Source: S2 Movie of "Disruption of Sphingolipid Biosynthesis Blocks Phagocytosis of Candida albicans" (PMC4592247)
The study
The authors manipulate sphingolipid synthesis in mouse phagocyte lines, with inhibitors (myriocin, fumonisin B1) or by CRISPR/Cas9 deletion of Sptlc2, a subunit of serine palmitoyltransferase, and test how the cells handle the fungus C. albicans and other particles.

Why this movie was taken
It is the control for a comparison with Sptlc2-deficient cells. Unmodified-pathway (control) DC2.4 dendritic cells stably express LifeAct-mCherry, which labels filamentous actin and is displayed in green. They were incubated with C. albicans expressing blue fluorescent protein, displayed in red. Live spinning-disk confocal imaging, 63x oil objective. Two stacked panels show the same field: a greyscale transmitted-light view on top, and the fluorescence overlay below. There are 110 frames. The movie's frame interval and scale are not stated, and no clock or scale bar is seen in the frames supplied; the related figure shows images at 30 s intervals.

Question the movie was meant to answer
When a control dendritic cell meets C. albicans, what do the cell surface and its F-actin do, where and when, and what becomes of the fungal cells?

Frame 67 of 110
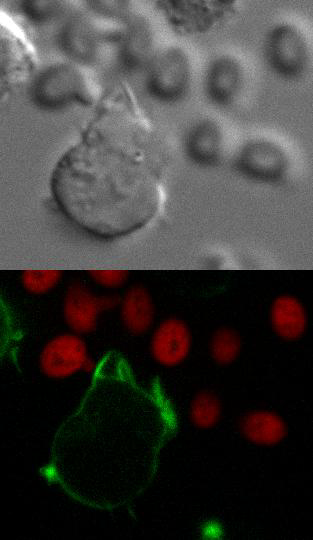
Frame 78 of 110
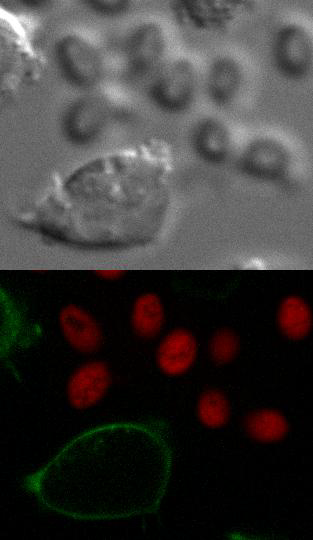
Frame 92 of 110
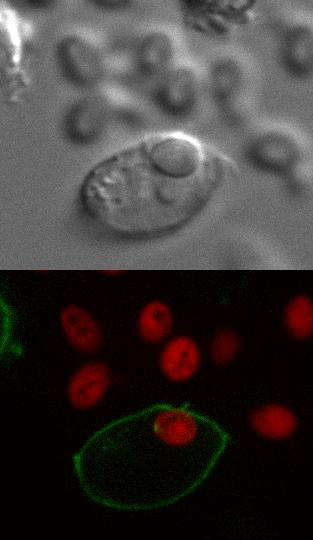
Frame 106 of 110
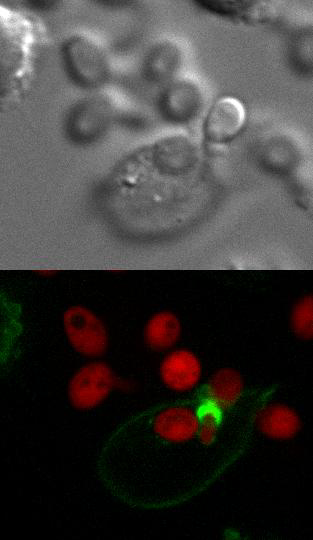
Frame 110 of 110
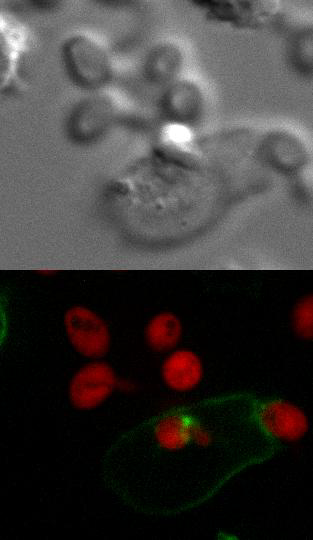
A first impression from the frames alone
The F-actin collar seems to move along the fungal outgrowth toward the mother cell, leaving more fungus inside behind it. Frames: at 103 a very dense F-actin collar surrounds the outgrowth, with only a small BFP tip past it on the dendritic-cell side. At 106 the F-actin is a crescent close to the mother cell, and a longer BFP piece lies beyond it inside the cell outline. Established: actin cuffs on partly engulfed hyphae are reported in macrophages (PMC5897098). Inference: the collar may be a moving engulfment front that travels to the mother-bud neck and stalls where the fungus widens, rather than a fixed clamp. Rotation of the outgrowth into the plane could also lengthen the visible piece.

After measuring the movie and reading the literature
Actin collar's apparent slide is probably fungal tilting
In one filmed event, a dense actin ring around a half-swallowed Candida cell shows no measurable approach to the yeast body, and the extra fungus seen beyond it is probably revealed as the fungus tips through the thin optical slice.

The test that would decide this, a z-stack over time with a fungal wall stain and a neck marker, cannot be run on this movie. What follows concerns one event in one dendritic cell.

A control cell that has already swallowed one yeast catches a second, which carries an outgrowth. At frames 102-103 a block of very dense F-actin surrounds the outgrowth's base. By 106 it is a crescent with a longer finger of fungus beyond it. The first reader proposed an engulfment front travelling toward the mother cell.

The lengthening is there: visible fungus past the collar grows from 24 to 33-35 px between 103 and 104-106. The approach is not. Mother-to-collar distance is 27-32 px in all six measurable frames, slope -0.09 +/- 1.44 px per frame. The same kind of measurement does register a cup closing around the first yeast, where the distance falls from 23 to 15 px.

The fungus meanwhile changes attitude. From 103 to 106 the outgrowth brightens from 41 to 71 while the mother dims from 94 to 75; five neighbours change little and in both directions. In transmitted light the mother passes from blurred, through sharp, to refractile, and at 107-108 the collar appears as a ring. My inference is that the fungus tips through the optical slice, so that more of the outgrowth comes into view beyond a nearly stationary collar (about 72%).

Several numbers count against me. Over 103-106 alone the slope is uncertain by 5 px per frame. If the real tip was always visible and the fungus rigid, the collar would have slipped from 51 to 30 px over 102-104. The same sum gives an unlikely 41 px at 107, which suggests that the visible tip is not always the true tip, but a slip of about a micrometre survives as a rival (about 18%). Outgrowth brightness falls again at 107. Cause and mechanism are untested.

The event does not clearly repeat: 1 of 3 yeasts contacted in this movie, and no clear case in 75 of 135 frames viewed of the Sptlc2-deficient movie, with one actin mass at the panel edge unclassifiable. S1 is a fixed z-stack.

Fig 6D and 6E cover the earlier engulfment, and the text describes a belt of actin stretching outward in general. Arrest of actin at a mother-bud neck was filmed in Dictyostelium, and cuffs on partly engulfed Candida hyphae are described in macrophages. What is left is one dendritic-cell example of a known structure, with apparent travel that is probably an effect of tilt.

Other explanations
1) Moving front that stalls at the neck. For: collar-to-tip grows 9 to 33 px in 102-104; the rigid-rod calculation implies a fall 51 to 30 px then a plateau; phagocytic cups do advance, as on the first yeast. Against: 0 of 3 slope windows show a projected approach that differs from zero, and the same calculation gives 41 px at 107, so its fully-visible-tip assumption fails at least there. About 18%.
2) Elongation past a fixed clamp. For: collar fixed, tip farther. Against: 12 px in two frames (103-105) is about 1.2 um/min if frames are 30 s (85-90 look like Fig 6D 0-150 s) and pixels about 0.1 um (from S1's bar), which I judge too fast; length falls again by 107. About 5%.
3) Display saturation hiding red under green: adds to the tiny tip at 103, cannot explain BFP beyond the collar. About 5% as sole cause.
4) Field-wide focus drift or bleaching: unlikely over 103-106, as five neighbours change in both directions; a mild dimming at 107 cannot be excluded.

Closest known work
Nearest: PMC3022777 (opened by passages), Dictyostelium with budded yeast: actin accumulates at the mother-bud neck, uptake stalls there, and cups switch between arrest and progress. Same: collar near a neck, front-then-stall idea. Differs: amoeba, S. cerevisiae bud mutant.
PMC5897098 (opened by passages): F-actin cuff at the neck of phagosomes around partly engulfed Candida-BFP hyphae, LifeAct, stable at least 90 min. Differs: macrophages, long hyphae.
PMC3694848 (opened by passages): sleeve-like BTK/Vav1/F-actin cuffs on Candida hyphae. Differs: macrophages; passages read do not track movement.
PMC8053999 (opened by passages): actin rings on hyphae, particularly at septa. Differs: macrophages, hyphal folding.
PMC3430864: abstract only, partial engulfment of hyphae.
Left as new: at most one dendritic-cell example of a known structure; no demonstrated movement.

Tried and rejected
My first draft called the collar stationary. The slope's confidence interval is too wide for that in the core window (103-106), so the claim is narrowed to 'no measurable approach'. Mother segmentation failed at 108; 108-110 are by eye only, and 107 is weak (mother section 283 px). Frame 102's 'tip' is near the collar edge and is not a reliable fungal tip. A cortex-line search was too noisy to use. S3's bright-actin frames (scan) were mostly ruffles and contacts; a fuller pass found thin actin at germ tubes but no clear collar.

